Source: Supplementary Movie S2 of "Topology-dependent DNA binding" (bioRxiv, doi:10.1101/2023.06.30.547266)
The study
The authors combine a physical model, bulk fluorescence assays and single-molecule imaging to study how intercalating dyes bind DNA in topologically closed and open forms.

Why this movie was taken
It is an example from the in vitro single-molecule assay; there are no cells. One 42 kbp DNA molecule is fixed to a passivated glass surface at both ends by multiple biotin-streptavidin bonds, so it cannot rotate freely. It was attached in 25 nM SYTOX Orange, an intercalating dye that unwinds DNA; the dye was then raised to 250 nM for imaging, to make the DNA positively supercoiled. Signal is SYTOX Orange fluorescence in false colour (apparently dark blue low, yellow high; no colour bar). The authors read local bright spots on the DNA as plectonemic supercoils. Continuous 561 nm laser light (HiLo mode) excites the dye and can also nick the DNA, which opens its topology. Single panel; printed clock 0.0 to 79.8 s, about 0.2 s per distinct frame. Scale not given.

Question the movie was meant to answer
Do the brightness and its distribution along the DNA change during continuous illumination, and if so when and how?

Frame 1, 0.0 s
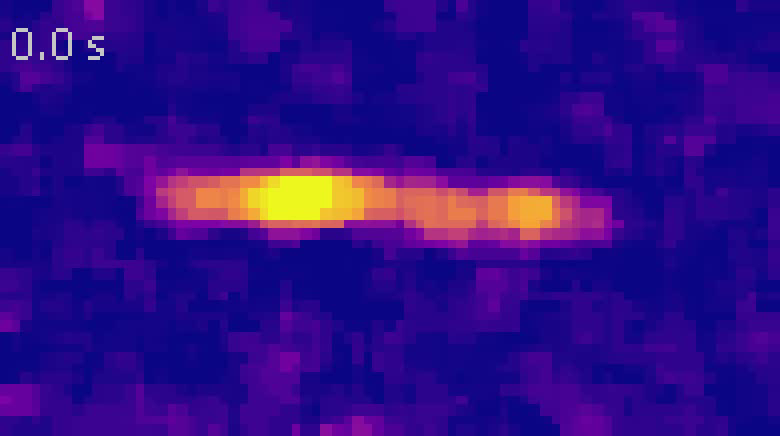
A single 42 kbp DNA molecule is stretched between two anchors on the glass, where multiple biotin-streptavidin bonds stop its ends from swivelling. As long as both strands stay intact, its linking number is fixed. SYTOX Orange slides between base pairs, fluoresces much more brightly once bound, and locally unwinds the helix. Raising the dye after attachment therefore loads extra intercalators onto DNA that cannot rotate, and the lost helical twist has to be compensated by positive supercoiling, partly as plectonemes, where the duplex coils around itself. That torsion should also resist further dye binding. The experiment asks what happens when the laser, probably through dye photochemistry, cuts one strand and lets the helix swivel.

At the start the molecule appears supercoiled and topologically closed. Dye lines the whole span between the anchors, but unevenly: a dominant spot sits about a third of the way from one end, with a smaller one nearer the other. On the authors' reading these are plectonemes, which pack more dyed DNA into a diffraction-limited spot. The main spot reaches the top of the display scale, so its full excess is hidden. One frame cannot exclude slack or uneven dye binding; moving spots would favour plectonemes.

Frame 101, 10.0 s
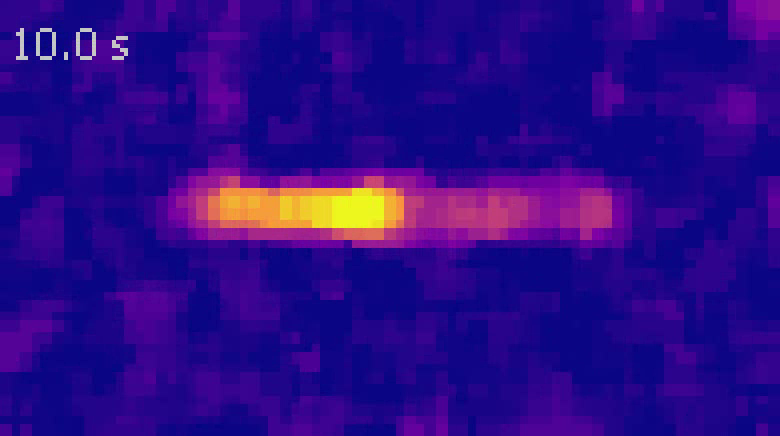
The DNA still behaves as a closed, supercoiled molecule, and its plectonemes appear both to trade length and to slide. The anchored ends hold while the bright spots rearrange within seconds. Two lie in one half at 1.6 s, and a large spot stays in that half until about 5.6 s. A weaker spot near the opposite anchor, present by 4.8 s, then grows as the first fades and dominates by 6.8 s, as expected if one plectoneme is fed at another's expense. From 9.0 to 10.0 s, by contrast, a spot beyond mid-span moves step by step through about a fifth of the span, ending just short of the middle with the half it left dim. That looks like sliding, with the loop fed from one side and drained from the other.

Moving spots argue against fixed patches of preferred dye binding. In other work, plectonemes on SYTOX Orange-stained DNA diffuse along the molecule (PMC13365190) and nucleate and terminate (PMC6301789). Writhe is probably being redistributed here at constant linking number, although thermal motion of slack DNA could contribute. Nothing suggests a nick: compact spots persist, and the signal summed over the molecule fluctuates without a trend.

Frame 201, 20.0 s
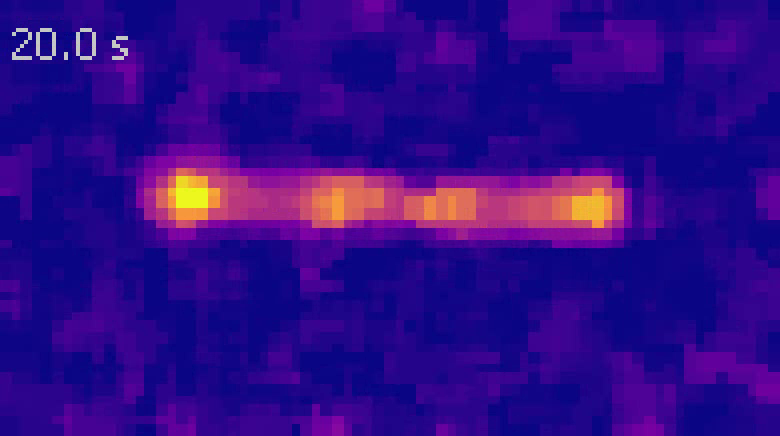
The DNA still looks closed and supercoiled, and its writhe travels along the helix as well as being divided among plectonemes. From 11.8 to 13.0 s one bright spot slides from beside an anchor to about two-fifths of the span, while a second holds its place beyond mid-span; the pair persists from about 12.0 to 14.8 s. They blend into a broad bright stretch at 15.0 s, and the excess then shifts progressively toward the other anchor, gathering in one compact spot about four-fifths along by 16.8 s. A gradual passage through intermediate positions is what a sliding plectoneme should show.

The next move is different. By 18.2 to 18.4 s the brightest spot has appeared in the opposite half, while a weaker one remains where the strong one was. That pairing suggests exchange of DNA length, one plectoneme shrinking as another grows.

The molecule also bows slightly at 11.6 and 15.0 s, so it is held at low tension. Such slack allows plectonemes to form, but its fluctuations may blur or mimic some spots. At 20.0 s the excess is split into a bright spot at one anchor, a lesser one at the other and two weak ones between. One dispersed state does not show a nick; lasting loss of spots would.

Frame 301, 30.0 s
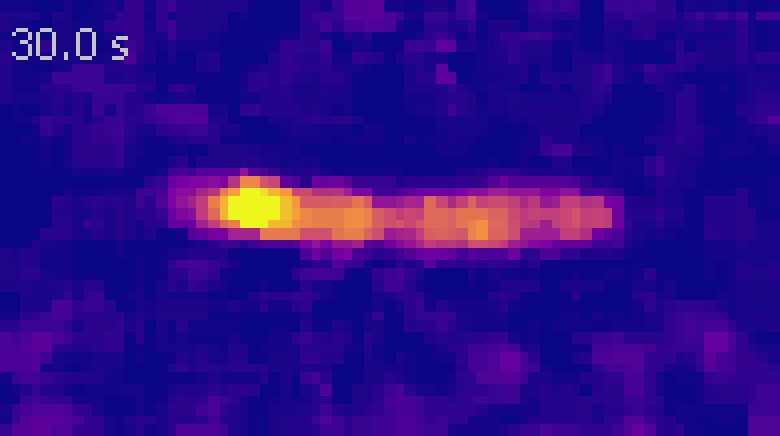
The DNA remains closed and supercoiled, and its writhe first gathers into one large plectoneme before dividing again. The dispersed state at 20.0 s was transient: four spots persist at 21.6 s, two remain by 23.2 s, and by 25.0 s one large spot dominates about two-thirds along from the anchor that was brightest at 20.0 s. It lies nearer mid-span at 26.8 s, leaving the DNA beside the far anchor dim, as expected if the plectoneme draws in duplex from its flanks. By 28.4 s two spots share the excess, and at 30.0 s the dominant one lies near the first anchor while the other has faded.

Merging probably saves the bending cost of extra end loops, whereas thermal entropy favours several plectonemes, so the molecule switches between these states. The late shift fits length exchange between two plectonemes better than one sliding across. The returning compact spots argue against a nick so far, and I see no lasting brightness change.

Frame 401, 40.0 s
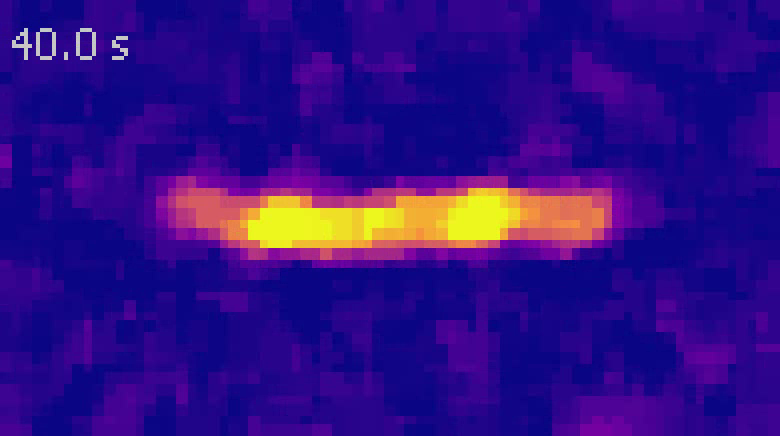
The DNA behaves as a closed, supercoiled molecule until about 38.8 s, then appears to lose its plectonemes and, up to a second later, to bind more dye, the sequence a nick would produce. Until then, writhe keeps passing between plectonemes: the dominant one near the first anchor gives way to two smaller ones by 33.2 s, one dominates again at 35.0 s, two are comparable at 36.8 s, and by 38.4 s most of the excess is back in one, leaving the far half dim.

That spot lies against the anchor at 38.8 s and has dispersed by 39.0 s. Through 39.6 s the excess sits in weak patches, apart from one brief spot by the far anchor at 39.4 s, while the summed signal is only about 10% above its earlier level. Earlier dispersed spells lasted up to about 0.6 s, so this one alone is weak evidence. Between 39.6 and 39.8 s the whole molecule then brightens, averaging about a third above its supercoiled level at 39.8 and 40.0 s. Excess hidden in a saturated spot cannot explain this, because at 39.6 s almost nothing was saturated. If one strand has been cut, the helix can swivel, shed its writhe and positive torsion, and take up more SYTOX Orange. Two bright spots remain at 40.0 s, so the change still has to last.

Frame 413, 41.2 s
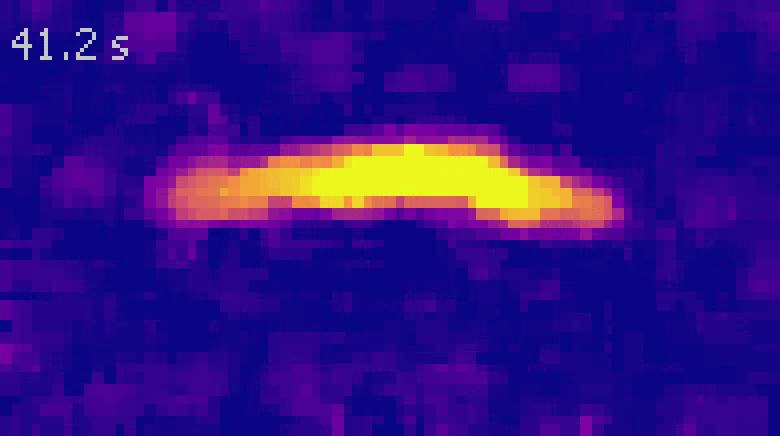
The DNA now behaves more like a nicked, torsionally relaxed molecule, with the cut probably made between about 38.8 s, when a strong compact spot was last present, and 39.8 s. The brightening has lasted 1.4 s: the summed signal averages about 1.4 times its supercoiled level, a minimum because much of the helix is saturated. Most of the span stays strongly stained, and the excess usually forms long stretches rather than one compact spot beside a dim half, as at 41.0 and 41.2 s. The molecule also swings more freely between its fixed anchors. The bow at 40.2 s is deeper than any seen while it was supercoiled, and it is followed by an S-shape at 40.6 s and an arch to the other side at 41.2 s.

A single-strand cut would explain both changes: swivelling removes the writhe, so plectonemes give their duplex back as slack, and relaxed helix can bind more SYTOX Orange, which also lengthens it. The wide bends begin with the brightening rather than when the spots disperse, which would fit a contribution from that lengthening, but a second of data cannot settle it. Local bright spots still appear, including one beside an anchor at 40.8 s with a dimmer stretch next to it, but they are gone within 0.2 s. Thermal bunching of slack DNA could produce these, though residual plectonemes cannot be excluded.

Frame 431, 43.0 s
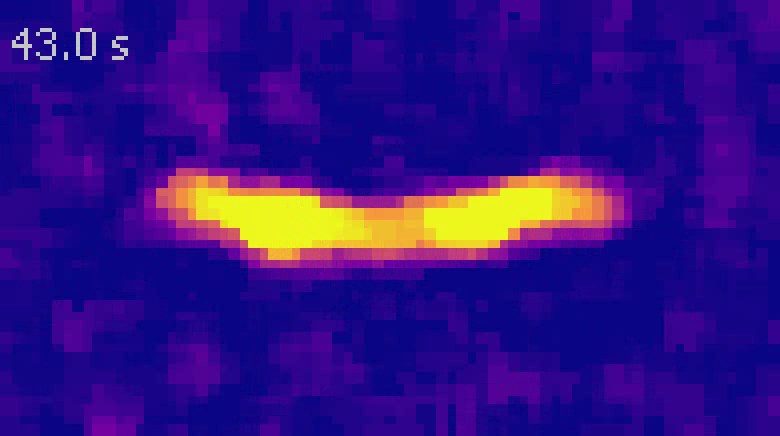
The DNA keeps behaving like a nicked, torsionally relaxed molecule, and the case for a cut is stronger because the bright state has now lasted about 3 s. Before the change, a dominant spot beside a dim half kept returning within a second; here both halves stay well stained. At 41.8 s the dye signal tightens into two spots with dimmer DNA near the anchors, but by 42.0 s it is again one long bright stretch.

The duplex also bends freely between its fixed anchors, passing from an arch at 41.2 s through an S-shape at 42.0 s to a bow on the opposite side at 43.0 s. Such swings fit thermal motion of slack DNA, with contour probably freed from plectonemes and added by intercalation.

The two bright stretches flanking a weaker middle at 42.4 s are one continuous stretch at 42.6 s, then two again at 42.8 and 43.0 s. Slack that bunches and spreads would alternate like this more readily than a pair of lasting plectonemes. The summed signal holds about 40% above its supercoiled level without a clear further rise, so most of the quick dye uptake is already over, although saturation makes this a minimum.

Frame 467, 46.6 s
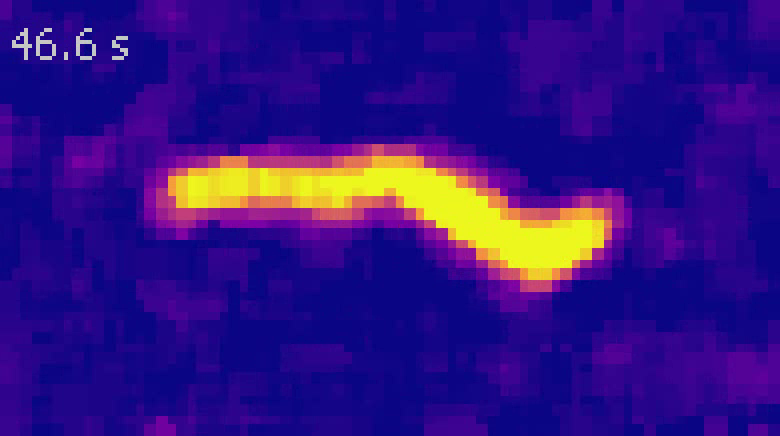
The DNA stays in the relaxed, dye-rich state, now for nearly 7 s, and seems to bind a little more dye. Almost the whole span is strongly stained at 43.2 s, and the summed signal from then on averages about 9% above its level from 39.8 to 43.0 s, roughly one and a half times the supercoiled value. Relaxed helix still filling toward equilibrium would do this, although a change in how the slack lies could contribute.

Dyed duplex also shifts lengthwise between the fixed anchors: one half is mostly brighter from 43.6 to 45.0 s, the other from 45.4 to 46.6 s. The excess spreads along extended stretches and no compact spot beside a dark half returns, which further supports a nick. Free of torsional stress, slack DNA would probably bunch and spread this way by thermal motion alone, without plectonemes to hold it.

The helix is visibly flexible across its length, bending into a V at 44.2 s, nearly straight at 46.0 s and a deep S by 46.6 s, when its visible path is about 5% longer than the distance between anchors. Released writhe plus intercalation would supply such slack. The weaker signal around 44.2 and 44.8 s recovers by 45.4 s, so it probably reflects DNA swinging out of focus more than dye loss.

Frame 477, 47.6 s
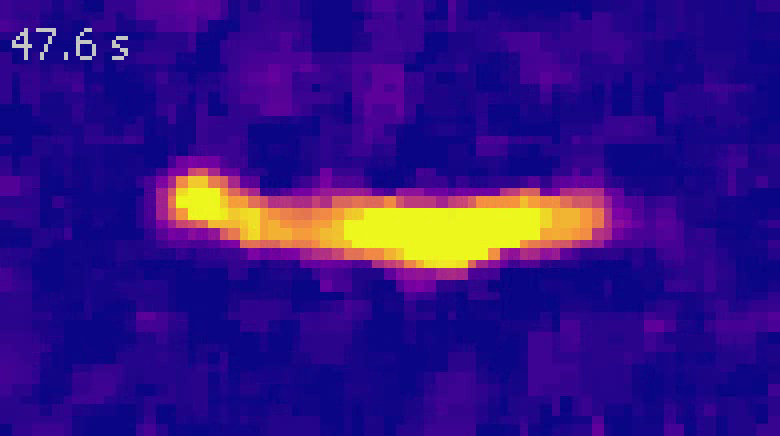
The DNA remains in its relaxed, dye-rich state, about 8 s after the probable nick, and its slack is reshuffled by thermal motion within fractions of a second. The deep S at 46.6 s has collapsed to a nearly straight line by 46.8 s. Intercalated duplex is unlikely to shorten that fast. The summed signal falls by about 15% with the collapse and recovers by 47.6 s, so part of the extra contour probably swung out of focus, toward or away from the glass, and the rest may have folded along the molecule's axis below the resolution limit.

The dyed duplex is split among three bright stretches at 46.8 s and two main ones at 47.2 and 47.4 s. By 47.6 s a single long stretch lies around mid-span, with a small spot at one anchor. The DNA between them stays well stained, unlike the dim half before the nick. The long stretch is broader than most of the earlier compact spots, which favours bunched slack, though a small residual plectoneme cannot be excluded. No lasting dye gain or loss is apparent.

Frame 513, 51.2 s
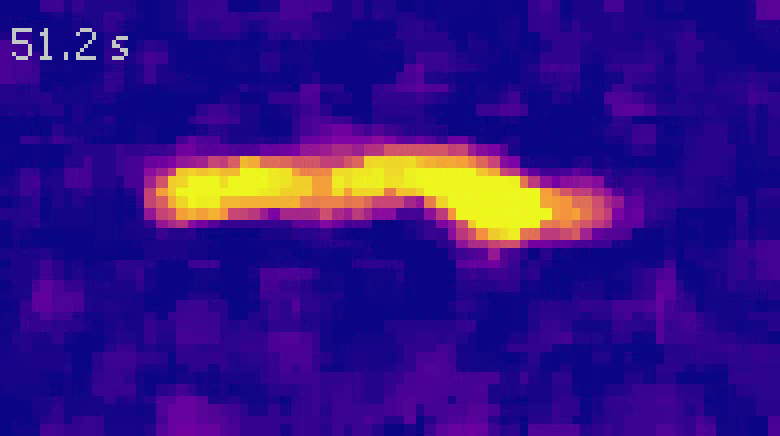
The DNA stays in the relaxed, dye-rich state, now about 12 s after the probable nick, and no return to one compact spot beside a dark half appears. Dyed duplex instead forms short-lived stretches: three separate ones at 48.8 s, one covering about two-thirds of the span at 50.0 s, and two flanking a narrow weaker gap at 50.6 s. By 51.0 s that gap has filled, and at 51.2 s a slighter thin place lies elsewhere along the helix. It was probably thinly packed slack, not a site lacking dye.

The helix bends into a tight trough beside one anchor at 49.2 s, a kinked arch at 50.0 s, a nearly straight line at 50.6 s and a shallow S at 51.2 s, as thermally driven slack would. It still spans both anchors, so any cut has left at least one strand continuous.

The summed signal holds at about one and a half times the supercoiled level with no trend, so SYTOX Orange binding has probably come close to a new balance. Free dye may be replacing what light destroys.

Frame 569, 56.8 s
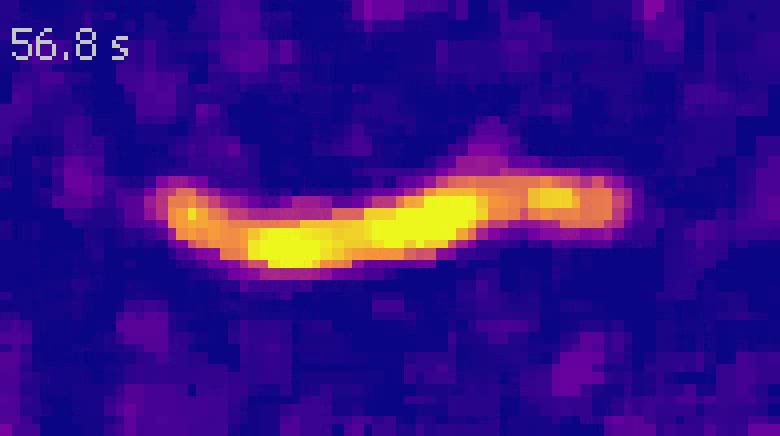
The DNA stays torsionally relaxed and dye-rich, now about 17 s after the probable nick, and it shows a slow bend with faster motion on top. From about 53.2 to 56.4 s the helix leans to the same side, deepest near 55.0 s, while kinks and bright stretches along it are remade every 0.2 to 0.4 s. It straightens at 56.6 s and bows the opposite way near one anchor by 56.8 s. In a slack polymer the longest bends relax slowest, so this fits thermal motion, though weak drift in the liquid could prolong one bow.

Dyed duplex is also shuffled lengthwise. It is packed toward one anchor at 53.2 s, leaving the stretch beside the other weakly stained, and gathers around mid-span by 54.0 s. At 54.8 s one flank of the arch thins out, but it is strongly stained again by 55.2 s. The bright part remains an extended stretch and the asymmetry does not last. Unevenly spread slack explains this more simply than renewed supercoiling, since a nicked helix cannot store torsion unless it is resealed, and no ligase is described here. With no trend in the summed signal, dye binding is probably near its new equilibrium.

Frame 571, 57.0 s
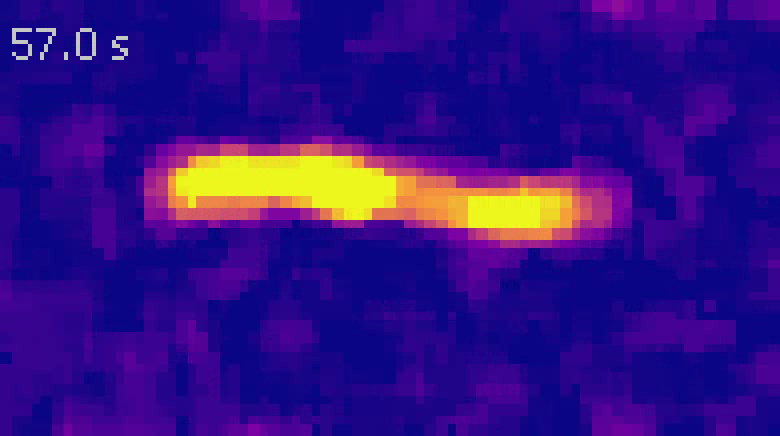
The DNA remains relaxed and dye-rich, and within 0.2 s its slack shifts toward the anchor where the bow had been. That bow has straightened into a slight bend the other way, and the two bright stretches at 56.8 s are replaced by one long stretch running from this anchor to about mid-span, plus a shorter one in the other half. The duplex between them stays well stained, while the last part beside the far anchor has weakened.

Thermal motion of the helix explains this better than local SYTOX Orange binding and release, because the gain beside one anchor coincides with thinning beside the other. The straightened bow probably folded its spare contour along the molecule's axis, adding signal there. The excess still covers nearly half the span, unlike the earlier compact plectonemes, so it does not suggest renewed supercoiling. One such step, with saturation, cannot show a change in total bound dye.

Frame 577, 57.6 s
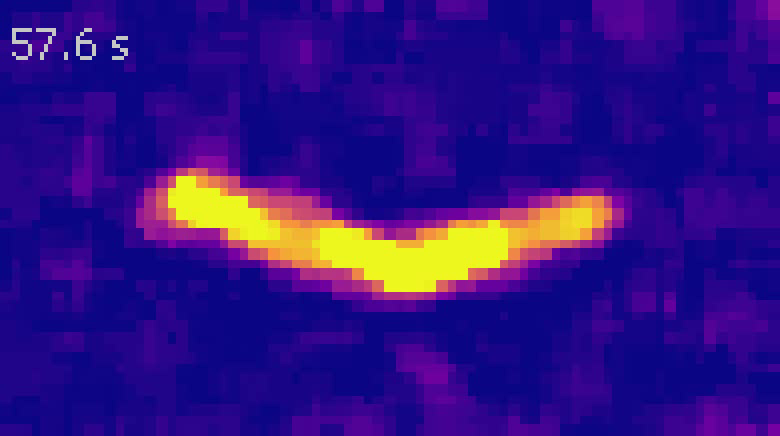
The DNA remains relaxed and dye-rich, about 18 s after the probable nick, and part of its slack goes from packing along the axis to a sideways bow. Dyed duplex first spreads away from the near anchor, so that by 57.4 s one almost continuous bright stretch covers about two-thirds of a nearly straight molecule. Within the next 0.2 s the helix bends into a V, with its longest bright stretch around the apex, a shorter one by the near anchor, and the far end, weak since 57.0 s, partly restained.

This fits the idea that straightened DNA folds its spare contour along its own line. Yet the V is only roughly 4% longer than a straight path, so much slack probably stays bunched, keeping the apex bright. A residual plectoneme there is possible, but the signal is extended, not compact. Bows to both sides over the movie favour thermal motion over steady flow. The summed signal stays within its usual scatter, so no lasting change in bound SYTOX Orange is apparent.

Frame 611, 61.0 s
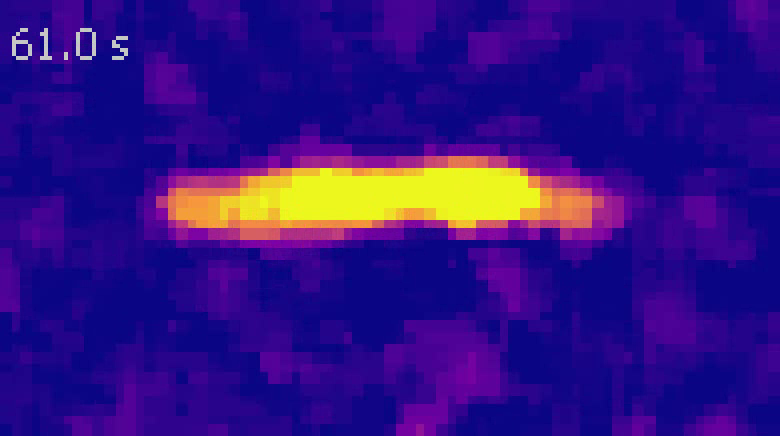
The DNA stays relaxed and dye-rich, now about 21 s after the probable nick, and it holds a wide bow to one side for more than 3 s while the bow's apex wanders. After the V at 57.6 s, two shallow troughs at 58.2 s merge into a deep one beside the near anchor at 58.8 s. By 59.2 s the apex lies toward the far anchor, the bow is deepest at 59.4 s, and the molecule still leans the same way at 60.8 s before lying nearly straight 0.2 s later. Slow decay of the longest bends and quick change of the shorter ones is expected of a slack, thermally driven polymer. Because the lean is so sustained, weak drift in the liquid may add to it.

At 61.0 s the excess dye signal covers the middle of the span, as if slack has folded along the axis, while DNA by both anchors is weaker. The far end had been strongly stained at 58.2 s, weaker around 59.0 s and strongly stained again at 60.6 s, so its dimming reflects thin packing or focus, not local dye loss. No compact plectoneme beside a dark half returns, and the summed signal shows no lasting change.

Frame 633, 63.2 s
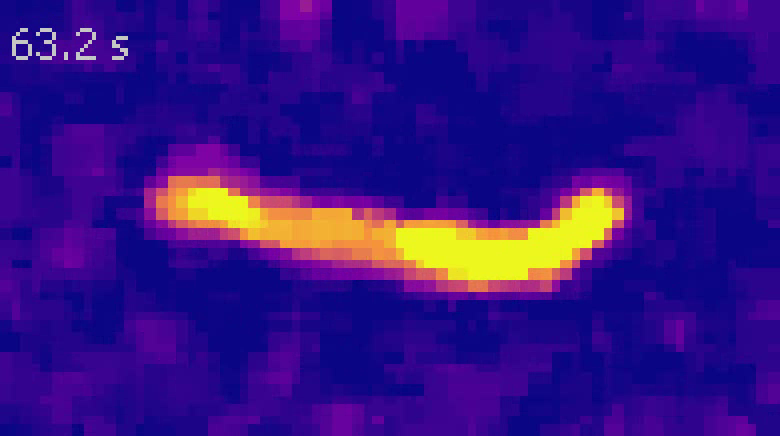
The DNA stays relaxed and dye-rich, now about 24 s after the probable nick, with slack redistributed along the helix and into bends of changing wavelength. A small mid-span arch at 61.4 and 61.6 s becomes an S by 62.0 s, then two troughs around a central crest at 62.8 s, and finally one broad bow deepest toward one anchor at 63.2 s. A low-tension helix fluctuating thermally would mix short and long bends this way.

At 61.2 s one half briefly carries a compact spot with thinner DNA toward mid-span, the form most like a plectoneme here. The summed signal also dips by about a fifth in that frame, and both features are gone 0.2 s later. A smaller spot in the same half at 62.0 s disperses as quickly. Plectonemes before the nick kept their place for longer, so brief bunching of slack, with part of the molecule out of focus, is likelier than renewed supercoiling.

Each anchored end is strongly stained at some point, one at 62.8 s and the other at 63.2 s, so end dimming again looks like slack or focus. Nearly the whole span is strongly stained at 62.8 s, but only briefly, so it shows no lasting SYTOX Orange gain.

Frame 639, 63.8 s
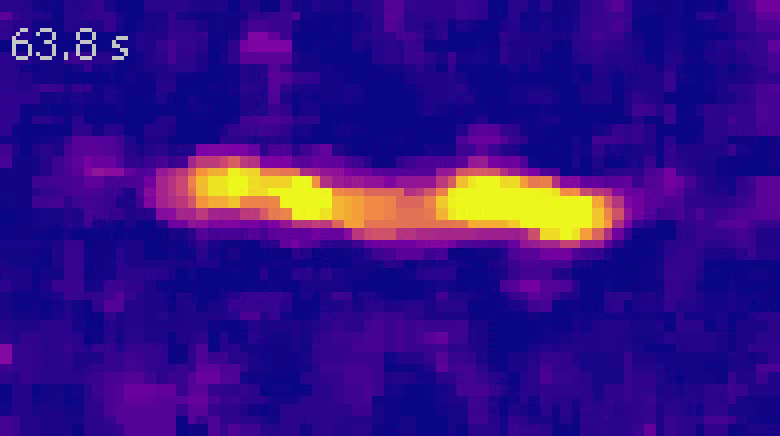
The DNA remains relaxed and dye-rich, and its slack leaves one half and returns within about 0.4 s. At 63.2 s the bowed half holds most of the excess dye signal. By 63.4 s the bow has flattened, yet that half is weaker and a bright stretch has appeared on the other side of mid-span. This qualifies my earlier idea that straightened DNA gets brighter by folding along its own line: here the spare contour probably passed along the helix, or part of it swung out of focus.

By 63.6 s the helix undulates gently and the half that had weakened is bright again. At 63.8 s a bright stretch about a third of the span long lies near its anchor, opposite a smaller pair of bright patches, with thinner but still stained duplex between. So fast a recovery fits moving slack better than SYTOX Orange loss and rebinding. The larger stretch could hide a small plectoneme, but no dark half accompanies it, so nothing here argues against the nick.

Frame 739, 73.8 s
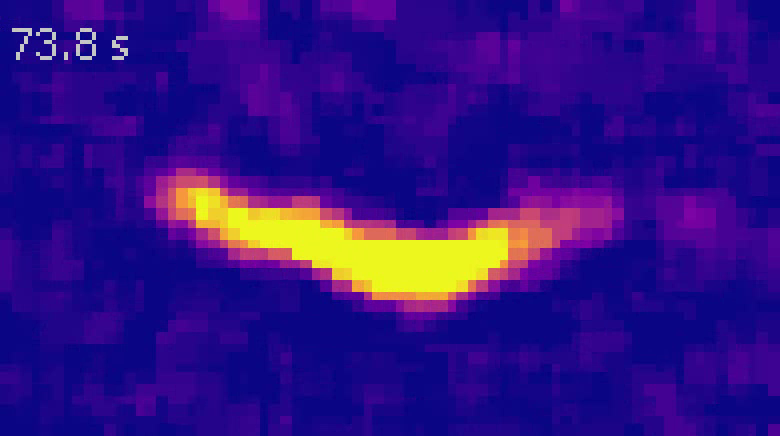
The DNA stays relaxed and dye-rich, now about 34 s after the probable nick, and a short dimming of the whole molecule proves reversible. From 64.6 to 65.8 s the signal runs low, and at 65.8 s it comes close to the supercoiled level. Yet the staining is then fairly even with only one modest spot, and by 66.2 s it is back to its usual strength. Re-formed plectonemes or dye loss would not come and go like this; DNA drifting out of focus probably explains most of it.

The slack otherwise keeps moving without settling into a compact plectoneme. The helix passes from an S at 67.2 s to a small arch at 68.8 s, a deep trough in one half at 70.4 s, nearly straight at 72.0 s and a broad V by 73.8 s. Bends to both sides weaken my suggestion of steady drift and favour thermal motion.

The anchor end that was bright at 63.8 s is weak at 65.0 s, strongly stained at 70.4 s, and dim again at 71.0 and 73.8 s, when duplex has probably been drawn into the bow and the other arm. Both anchors still hold one continuous molecule, so no double-strand break is evident. Over these 10 s the summed signal averages the same as before, so bound SYTOX Orange appears steady.

